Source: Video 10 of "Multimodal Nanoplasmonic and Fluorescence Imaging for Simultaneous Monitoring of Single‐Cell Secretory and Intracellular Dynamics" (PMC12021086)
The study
The authors built a microscope that images single living cells on a gold nanohole sensor, recording secreted molecules without labels together with fluorescence and bright-field images. Here they use B2A2 cells (rat IgM-secreting hybridoma) stably transduced with the PIP-FUCCI cell-cycle reporters (PIP-mVenus and Gem-mCherry).

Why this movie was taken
It is the bright-field channel of one representative cell; the reporters, IgM map and SYTOX death dye are in companion movies and are not seen here. The view is a single grey-scale panel from above through a 40X water-dipping objective. One cell was loaded into an open-top PDMS microwell (150 µm nominal diameter, 80 µm high) on the antibody-coated sensor. The solid white line is the cell boundary drawn by deep-learning segmentation. The dashed white circle is not explained; it may be the well mask used for analysis. One frame every 15 min, 81 frames, 0 to 1200 min (printed clock). No scale bar.

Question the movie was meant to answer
How do the cell's size, shape, position and number behave over 20 h in the well?

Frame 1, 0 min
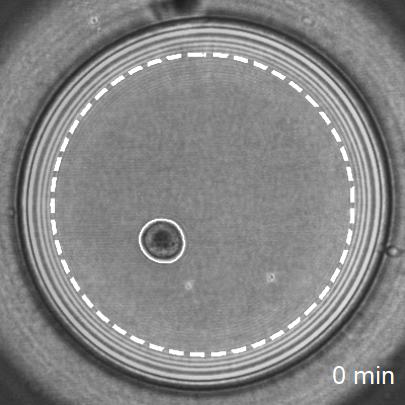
A hybridoma is an antibody-secreting B-lineage cell fused to a myeloma cell, so it combines professional secretion with unlimited division. In such cells, IgM is assembled in the endoplasmic reticulum, passes through the Golgi and leaves in vesicles. Here it would be caught by antibodies on the gold sensor that forms the well floor. Hybridomas normally grow in suspension or loosely attached; they gain mass through G1, S and G2, then split in two at mitosis. The PIP-FUCCI reporters follow that cycle in companion movies of this same cell, which start with PIP-mVenus high and Gem-mCherry near zero, the G1 state.

At the start, one cell lies off-centre on the floor, well clear of the wall. Its cortex holds it nearly circular, with a smooth edge and no spreading, protrusions or blebs, as expected for a weakly adherent cell under cortical tension. If the well is its nominal 150 µm, the drawn outline is roughly 18 µm across; the line sits a little outside the cell's dark rim, so the cell itself is slightly smaller. The dark, grainy interior fits an intact cell with dense contents, though the darker centre could be nucleus or simply light refracted by a sphere. The cell is probably alive, but bright-field alone gives neither cycle phase nor secretion rate. The small specks nearby are probably debris.

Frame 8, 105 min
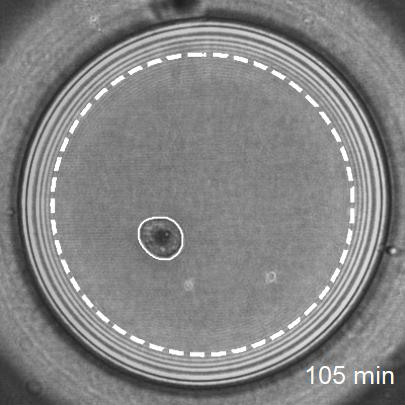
The cell leaves G1 and begins copying its DNA in this interval, yet its outside hardly shows it. In the companion movies of this same cell, PIP-mVenus is steady to 60 min and falls to about half by 90 min and near background by 105 min. That reporter is destroyed at the G1/S boundary in other PIP-FUCCI cells (PMC11564245). Here the cell stays whole and undivided, but its outline flexes from near-circular to slightly oval or blunt-cornered and back, ending mildly angular at 105 min. Actomyosin in the cortex is probably shifting tension around the edge, without blebs or a lasting front. The cell's centre strays only 1–2 µm, so it wobbles in place rather than crawls, held perhaps by weak contact with the antibody-coated floor.

Inside, small granules change place between frames: a dark one sits at the edge at 15, 45 and 60 min, and bright ones appear from 75 min. They could be vesicles, lipid droplets or vacuoles carried through the cytoplasm, or the whole cell may be rolling. A slight focus drift could also turn dark granules bright, so I would not call them new.

Width remains about 18 µm. A cell doubling in roughly a day would widen by only about 2% in this time, too little to resolve here, so growth remains possible.

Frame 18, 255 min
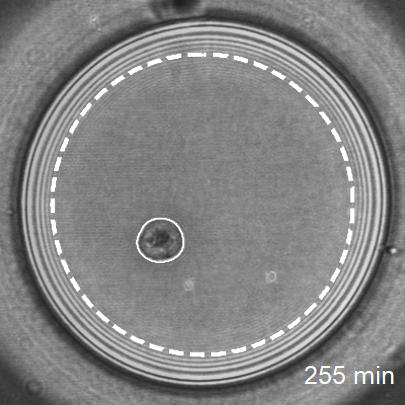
The cell is still single and intact, and it may now be showing growth. Its outline is about 19 µm across against roughly 18 µm at 105 min. Averaged over neighbouring frames, projected area creeps up by about 5%, which is what a cell doubling in about a day would add, so biosynthesis could account for all of it. Slight flattening or a looser segmentation line could still contribute. The companion movies place this growth in S phase: PIP-mVenus stays at background while Gem-mCherry climbs steadily. In HeLa cells, volume grows faster in S–G2 than in G1 (PMC8798040), so early enlargement here is plausible.

The cortex keeps remodelling: the cell alternates between round and oval, most elongated at 120 min, and at 225 min stretches obliquely into an egg shape with a dark granule near one side. At 240 min a similar body lies there as a pale ring around a dark core, and by 255 min it is indistinct, probably moved or out of focus. This looks like a brief actomyosin-driven polarisation that never becomes crawling, since the cell's centre stays within about 2 µm. The cytoplasm is mottled around a persistent dark centre, with no furrow or blebs, so I see no sign of division or apoptosis.

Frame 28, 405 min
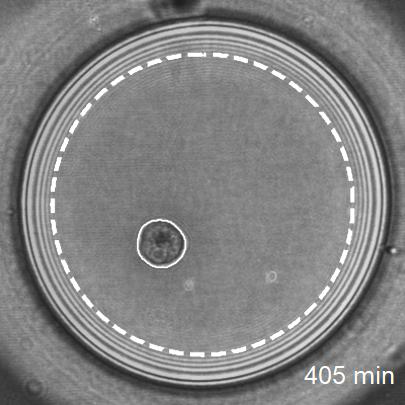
The cell appears to keep growing while remaining single. After a small dip at 285 min, its outline enlarges gradually to about 20 µm across at 405 min, giving roughly 10–12% more projected area than at 255 min. Doubling in a day would predict about 5%, so biosynthesis probably contributes, but swelling, flattening or segmentation error may add to it. The companion reporters still read S phase, and the companion IgM map shows a bright halo of captured antibody around the cell by 405 min, so it is secreting as it grows. The cortex still flexes, making the cell slightly oval at 360 min and blunt-cornered at 375 min before it rounds up again. This mild rounding is not mitosis, as the cell is in S phase and shows no furrow.

A round body is distinct in the cytoplasm: dark near the edge at 330 and 360 min, ring-like around a dark core at 375 min, and a paler ring at 405 min. It resembles the ringed body of 240 min. If it is one body, it is probably a vacuole, large vesicle or lipid droplet moving through focus. The persistent dark centre stays nearly in place, favouring internal movement over rolling, although lensing could create that centre.

The cell holds within about a micrometre for most of the interval, then jumps about 3 µm at 390 min and nearly 4 µm back by 405 min.

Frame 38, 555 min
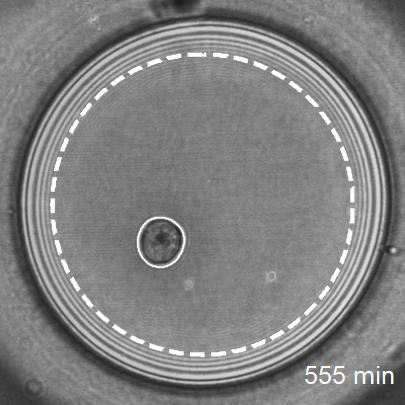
The cell remains single and intact and is still enlarging, but in a step rather than a smooth climb. Its projected area holds roughly level until about 510 min, then rises by about 6% and stays there from 525 min, ending at about 20 by 21 µm. Averaged over neighbouring frames this is about 5% above the 405 min level, the rate expected of daily doubling, though single frames scatter by several per cent and a change of shape could produce a step. The companion reporters support an interphase cell: PIP-mVenus remains near background and Gem-mCherry keeps climbing, so it is still in S phase.

The cortex keeps flexing: the cell is elongated at 510 min, angular at 525 min and smoothly oval at 555 min. It drifts up to 2–3 µm, then returns close to its starting place, which fits loose attachment better than directed crawling.

The ring-like body is no longer distinct from 435 min, probably moved out of focus or dispersed, though a dark granule reappears at the cell edge at 525 min. The dark centre persists but changes between compact and ragged, perhaps through organelle rearrangement or slight rotation; without a furrow or clear plate, this does not indicate mitosis.

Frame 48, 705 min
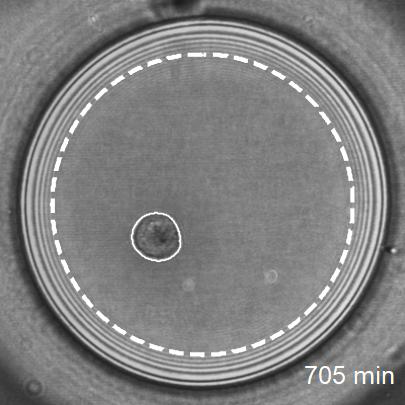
The cell seems to finish S phase here and start into G2. In the companion movies of this same cell, PIP-mVenus lifts clearly off background from about 615–645 min and keeps rising while Gem-mCherry continues up. Return of PIP-mVenus beside Gem marks S/G2 in other PIP-FUCCI cells (PMC11564245), and the rise is gradual, so the boundary is uncertain by an hour or so. From the outside the cell stays single and intact, remodelling its edge without net enlargement. It is oval at 600 min (about 21.5 by 19 µm), angular at 630 and 660 min, bluntly pointed at 675 and 690 min, and nearly round with one flattened side by 705 min. Projected area peaks near 630 min and ends within about 1% of its 555 min value, so growth may have paused or be hidden by cell height.

Movement becomes stronger late: the cell shifts about 3 µm between 675 and 690 min, then about 3.5 µm in another direction by 705 min. Actomyosin contraction with partial release from the floor could do this, as could passive drift; two steps in different directions do not establish crawling.

The dark centre looks ragged and somewhat star-shaped at 585 and 630 min, then lies off-centre at 705 min. Organelle rearrangement or a slight roll could explain this, although focus has also softened. I see no furrow or blebbing, so neither division nor apoptosis is evident.

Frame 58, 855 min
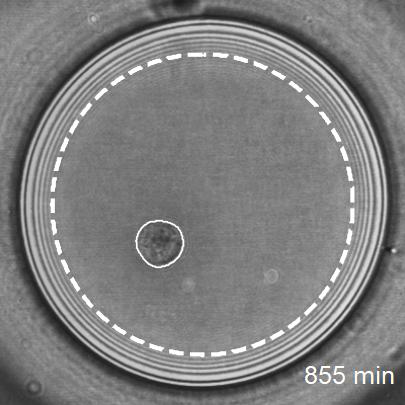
The cell, now probably in G2, pushes out a broad lobe and pulls it back. At 765 min one side bulges about 4 µm beyond a curved inner boundary, with a concave shoulder beside it, stretching the outline to about 22 by 18.5 µm; by 780 min only a blunt corner remains. The companion Gem-mCherry signal stays in the main body, so the lobe is cytoplasm, probably a large bleb or blunt protrusion from local cortical weakening or contraction, rather than a furrow. A single retracted lobe is not apoptosis. The same reporters show PIP-mVenus regaining its early G1 level by about 840–855 min with Gem still rising, which fits G2.

Projected area peaks with an elongated shape at 795 min, then falls to about 7% below the 705 min value by 855 min, at roughly 19.5 µm across. It could reflect a rounder, taller cell rather than lost mass; bright-field cannot measure volume.

The cell shifts by 3–4 µm in most steps from 720 to 765 min and again from 795 to 840 min, reversing each time and ending only about 3 µm from its start. These reversals point to loose-contact wobble, active or passive, rather than directed crawling.

Inside, a pale curved band partly encircles the dark centre at 735 min, is ring-like at 780 min, and gives way to mottling by 855 min. It may be cytoplasm or organelles, with rolling or focus altering its appearance.

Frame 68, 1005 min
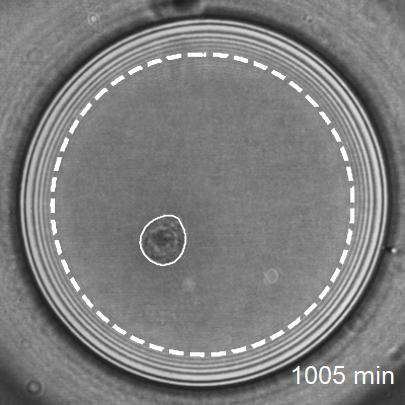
The cell is still single after almost 17 h, keeping its size while its cortex goes on changing shape. Its outline widens slightly at 885 and 900 min, is slightly narrower at 960 min, and ends at about 19 by 20.5 µm, so projected area stays within roughly 6% of the 855 min value. The companion reporters show PIP-mVenus and Gem-mCherry both high and rising, the G2 pattern, so the cell is not held before DNA replication; it has yet to enter mitosis. That need not be arrest: in the study's other movie of a single cell that divides, about 9 h pass between the rise of this signal and division.

One side is flattened at 930 min, and by 1005 min the cell is egg-shaped with a blunt corner, probably from uneven actomyosin tension. It drifts about 4–5 µm from its 855 min place by 945 min, then moves more than 3 µm back in the next 15 min, supporting loose-contact wobble rather than crawling.

The pale curved band around the dark centre reappears at 885 min and more completely at 1005 min. The Gem-mCherry nucleus shifts within the cell without the dark centre reliably following it, so that centre is not a safe nuclear landmark and lensing remains a strong explanation for both features. I see no furrow or blebs.

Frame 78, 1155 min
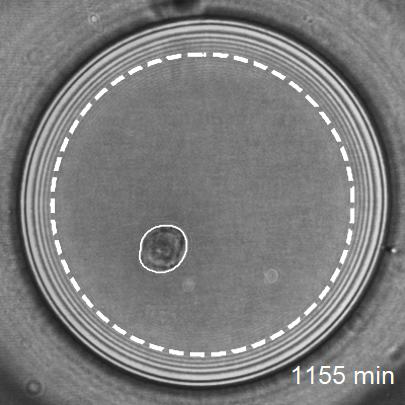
The cell is still single and intact after more than 19 h and shows no sustained growth, only continued cortical remodelling. Its egg-like corner has gone by 1020–1035 min and it is nearly round at 1050 min, but at 1065 min it is drawn out with a narrowed corner from which a tiny knob projects past the drawn outline. By 1080 min the knob has gone; a small retracting protrusion or bleb could look like this. The cell is slightly wider at 1110 min (about 20.5 µm), then mildly oval with one blunt end at 1155 min (about 19.5 µm across). Projected area varies by only about 5%, so volume could still change unseen through height. The companion reporters keep both PIP-mVenus and Gem-mCherry rising in a compact nuclear region, which fits G2 with an intact nucleus and not mitosis.

Movement is again uneven: the cell jumps nearly 4 µm out at 1065 min and back by 1080 min, then shifts 3–4 µm between 1125 and 1155 min, as expected of a cell loosely held on the floor.

The dark centre is compact at 1110 min, patchy at 1125 min, and replaced by nested rings around a small pale spot by 1155 min. Rolling or organelle movement could do this, but such concentric rings also suggest lensing, which weakens the idea of a lasting perinuclear band. Nothing here looks like the widespread blebbing or collapse of a dying cell.

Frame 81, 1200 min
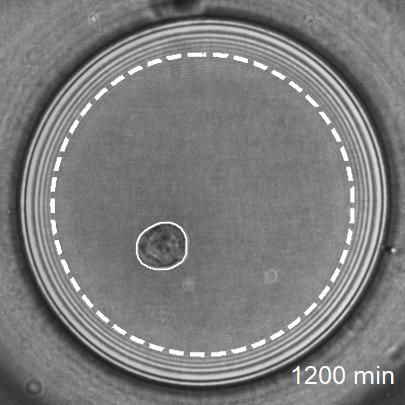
The cell ends the 20 h alive-looking, single and undivided, probably in late G2, with its cortex and contents still being rearranged. The companion PIP-mVenus and Gem-mCherry signals are at or near their brightest and still concentrated in one nuclear body at 1200 min, so the nucleus has probably not yet broken down for mitosis. The outline is obliquely oval at 1170 min, nearly round at 1185 min and blunt-cornered at 1200 min (about 21.5 by 19.5 µm), probably through uneven actomyosin tension. It jumps about 3.5 µm after 1170 min and almost fully returns by 1200 min, again a loosely held cell rather than a crawling one.

The nested rings give way to bright granules at 1170 min, dark patches at 1185 min and coarse mottling at 1200 min. The granules may be vesicles or lipid droplets, though rolling or focus could reverse their contrast; the rings' brevity favours lensing.

Overall, projected area rose by roughly a quarter, mostly in the first 9–10 h; the cell's own dark rim enclosed less extra area at the end, so part of the last rise may be a looser outline. A sphere doubling daily would have gained nearly half, so growth probably slowed after S phase, unless height increased unseen. No furrow appears.

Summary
A hybridoma must build mass for division while making, folding and exporting IgM. Its actomyosin cortex holds it rounded because it adheres only weakly. This cell stayed single and intact for 20 h. It was nearly circular and about 18 µm across at 0 min, and about 19 µm by 255 min. Most of its enlargement came before about 600 min, consistent with biosynthetic growth. Projected area then dipped by about 6% by 855–1005 min and recovered, ending roughly a quarter larger than at the start (about 21.5 by 19.5 µm).

Companion reporter movies of the same cell show what the bright-field view cannot. PIP-mVenus fell near 90 min as the cell passed from G1 into S, returned from about 615–645 min as it entered G2, and was still high with Gem-mCherry at 1200 min. The early growth therefore spans late G1 and S, and the plateau is mainly G2.

The cortex kept flexing, giving a flattened side at 705 min, a broad retracting lobe at 765 min, an egg shape at 1005 min and blunt corners at 1200 min. The cell shifted by up to about 4 µm in 15 min but kept returning, as expected of loose contact with the floor; its average step doubled in the second half. Its interior changed from a compact dark centre to coarse mottling, through organelle movement, rolling or focus change. No furrow, sustained blebbing or collapse appeared, so I saw neither division nor overt death.

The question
The movie answers this clearly for number and position, and partly for size and shape. One cell is present throughout, so it did not complete division; a cell in the study's companion movies splits unmistakably in two within one frame interval. This cell ends only about 2 µm from its starting place (0 and 1200 min), well clear of the wall. Its outline changes reversibly between round, oval, lobed and blunt-cornered (255, 705, 765, 1005, 1200 min). Projected area rises early and then roughly levels off (0, 255, 600, 1200 min), but height is unseen, so volume growth is uncertain. The nearby specks blur into rings after 0 min, and late in the movie the outline sits slightly farther outside the cell's dark rim, so focus and segmentation may have added to the final size. Cycle phase and secretion come only from the companion channels: the IgM map shows captured antibody spreading around the cell, faint at 105 min and bright by 405 min.

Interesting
1. The cell enlarged through S phase, then levelled off in G2 without dividing. It may have slowed its growth or grown taller. I am confident it was not held in G1, and moderately sure of the area trend, but not of slowed growth. Nor is G2 arrest shown: the dividing companion cell took about 9 h from the rise of PIP-mVenus to division, about as long as this cell was followed after its own rise. Endothelial cells spend only about 1.8 h in G2 (PMC11564245), so a long G2 in this line is worth testing with longer imaging of many cells and volume measurement.

2. The cell changed shape and shifted repeatedly, more strongly after about 675 min, yet stayed near one spot. Cortical contractions may be pulling against weak contacts, perhaps including surface IgM held by the sensor antibodies. The 765 min lobe lay outside the nuclear signal, so it was a cytoplasmic bulge and not a furrow. I am confident of the confinement, but the tether is a guess. Blocking myosin II, using a surface without capture antibody, and faster imaging with beads to reveal passive flow would separate the causes.

3. The dark centre gave way to mottling, with pale bands at 735, 885 and 1005 min. It did not reliably follow the Gem-mCherry nucleus, so it may be partly a lensing effect. Secretory organelles may still be rearranging around the nucleus, or the cell may be rolling. My confidence is low. Live endoplasmic reticulum and Golgi labels in z-stacks, aligned with the nuclear reporters and IgM map, would test this and any link to secretion.

